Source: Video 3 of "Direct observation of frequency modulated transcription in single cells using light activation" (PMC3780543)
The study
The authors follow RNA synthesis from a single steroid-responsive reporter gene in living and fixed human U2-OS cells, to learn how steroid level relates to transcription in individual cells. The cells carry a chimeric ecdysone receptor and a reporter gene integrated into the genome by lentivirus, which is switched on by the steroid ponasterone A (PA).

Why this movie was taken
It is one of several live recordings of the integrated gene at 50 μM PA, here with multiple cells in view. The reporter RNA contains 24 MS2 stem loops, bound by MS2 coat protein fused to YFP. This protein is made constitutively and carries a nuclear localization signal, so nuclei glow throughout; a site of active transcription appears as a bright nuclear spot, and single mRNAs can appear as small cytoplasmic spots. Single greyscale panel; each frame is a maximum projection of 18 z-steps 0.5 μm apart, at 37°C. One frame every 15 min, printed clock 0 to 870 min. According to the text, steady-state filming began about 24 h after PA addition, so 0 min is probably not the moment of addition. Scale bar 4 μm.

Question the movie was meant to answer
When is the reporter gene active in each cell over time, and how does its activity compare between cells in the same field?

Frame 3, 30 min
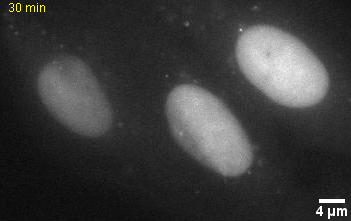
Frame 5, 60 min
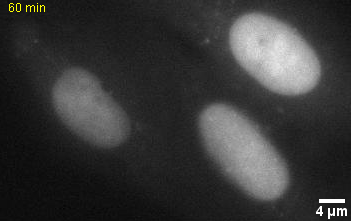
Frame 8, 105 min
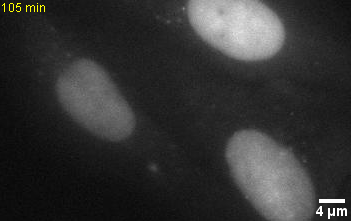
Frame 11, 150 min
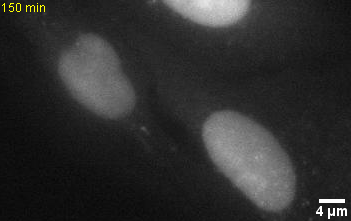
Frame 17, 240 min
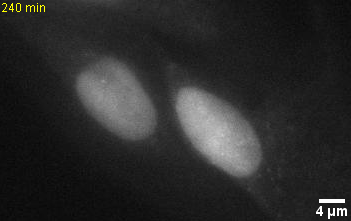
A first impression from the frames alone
Two nuclear spots present together at 120 min and again at 210 min, about 3.5 µm apart. Seen: at 120 min the bright spot at the original (0 min) place has a weaker companion roughly 3-3.5 µm away. By my rough by-eye mapping onto the nuclear axis, that companion lies near the second place that recurs at 165-225 min. At 210 min two compact spots are again about 3.5 µm apart, but only one fits the recurrent place. Inference: if both known places light up in the same frame at 120 min, one locus that has merely shifted is a poor explanation. Two integrations, or two copies of the integration-bearing chromosome in these aneuploid cells, fit better, so the 'gene' in this cell may be two independently firing copies.

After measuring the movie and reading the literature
Two reporter spots in one "single-gene" nucleus
In 2 of 8 nuclei filmed to follow one reporter gene, two well-separated spots shone at the same moment, and in one of them the second spot kept its place for at least half an hour, which suggests, but does not prove, that this nucleus carries more than one working copy of the gene.

Copy number cannot be measured from these projections: there is no DNA FISH and no z-stack. What follows is about where and when spots appear.

The reporter line was made to watch one gene. If a nucleus holds two active copies, spots coming and going may not be one gene switching. The reader's 120 min frame is real: two compact spots 3.3 µm apart at 12.6 and 9.5 noise units. It is the only such frame in 115 nucleus-frames of this movie, and inverted images of four movies give none in 333. After registration, the brighter spot sits at the place active at 0 min; the companion lies 0.6-0.9 µm from the place active at 165-225 min. A faint pair at both places appears at 180 min. The 210 min pair fails, because one spot is noise-level and off the first place. Support for the second place depends on tolerance: p=0.36 at 0.8 µm, 0.002 at 1.2 µm.

Alone, this could be a passing RNA. The companion's flux is within the range of cytoplasmic specks, and Video 1, a single-site nucleus, shows companions that do not last.

Video 4, the Figure 2 cells, is stronger. Its upper nucleus has two spots at 11 to 19 noise units in three consecutive frames, about 7 µm apart, with weaker pairs at the same places 75 min earlier and over four hours later. The two places brighten together (rho 0.64; 0.41 without any pair frame), whereas control places do not (about 0.09). Against this, the second place's recurrence outside those three frames is marginal (p 0.06), and both places partly follow nuclear area. Video 2 shows one site throughout.

So 2 of 8 nuclei show a strong simultaneous pair, and 1 of 8 holds it. Two transcribing copies is the best reading, about 80% for the Video 4 nucleus and 60% for the middle nucleus here. I do not extend it to the clone. Two integrations and a duplicated chromosome remain equally open.

The paper calls these single-gene sites. Results cite MOI 0.1, Methods efficiencies of about 90%. Figures 1, 2, 2-S1 to 2-S3 and 4 mark or plot no second site, though Video 5 shows one outside the analysis box.

Replicated-provirus doublets (PMC3351450) and several active alleles in U2OS (PMC6994078) are known, so the phenomenon is ordinary. If each site was tracked alone, the published durations may stand.

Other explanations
Released nuclear RNA, RNA cluster or a speck over or under the nucleus as the companion: about 35% for the 120 min companion, about 15% for Video 4. For: companion flux 473 is inside the cytoplasmic speck range (median 242, 90th percentile 517); Video 1 frames 51 and 52 show companions at z 7.6 and 9.2 near the nuclear rim that change place between frames, and its frame 1 pair is a large rim blob plus a speck just outside. Against: in Video 4 the second spot keeps its place in three frames 15 min apart, flux 490-944.
One locus shifting, or the nucleus rolling about its long axis: under 5% for same-frame pairs. A and B have similar axial positions and opposite sides, so rolling could explain frames with one site, and remains a rival for the left nucleus.
Sister chromatids: under 5%. Published doublets are adjacent (PMC3351450); 3.3 and 7 µm are far for sisters (inference).
Noise or compression: rejected at 120 min (no inverted pair in 333 nucleus-frames); not rejected for the second 210 min spot.

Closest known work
Nearest: PMC3351450 (opened by passages). Single-copy MS2 retroviral reporters in mouse ES cells, copy number checked by Southern blot; 25-32% of cells show adjacent doublets assigned to sister chromatids by immunoFISH. Same: two MS2 spots from an integrated provirus. Differs: adjacent sisters, not places 3-7 µm apart.
PMC6994078 (opened by passages). U2OS with MS2-tagged alleles, fixed cells, counts active sites per cell and reports three active IPO7 alleles in some cells because chromosome 11 is triploid. Same: several active sites in a U2OS nucleus. Differs: endogenous gene, one tagged allele.
PMC9311490 and PMC3926685: abstracts only; allele comparison in fly embryos, and U2OS polyploidy.
Left as new: only that 2 of 8 nuclei in these "single-gene" recordings show widely separated simultaneous sites.

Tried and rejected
210 min as a second instance of the pair: rejected, extra spot off site A and noise-level. Tight (0.8 µm) test of the companion's place: not significant (p=0.36). Recurrence of Video 4's second place outside frames 10-12: marginal (p 0.06). Focus or thickness as the cause of joint brightness in Video 4: not sufficient against control places, not excluded as a contributor. Video 1 pairs at z>=8: inspected and not counted. Much of frames 23-46 of the middle nucleus was unusable because touching nuclei merge in segmentation. Literature searches for allele-resolved bursting from the same group found nothing closer.

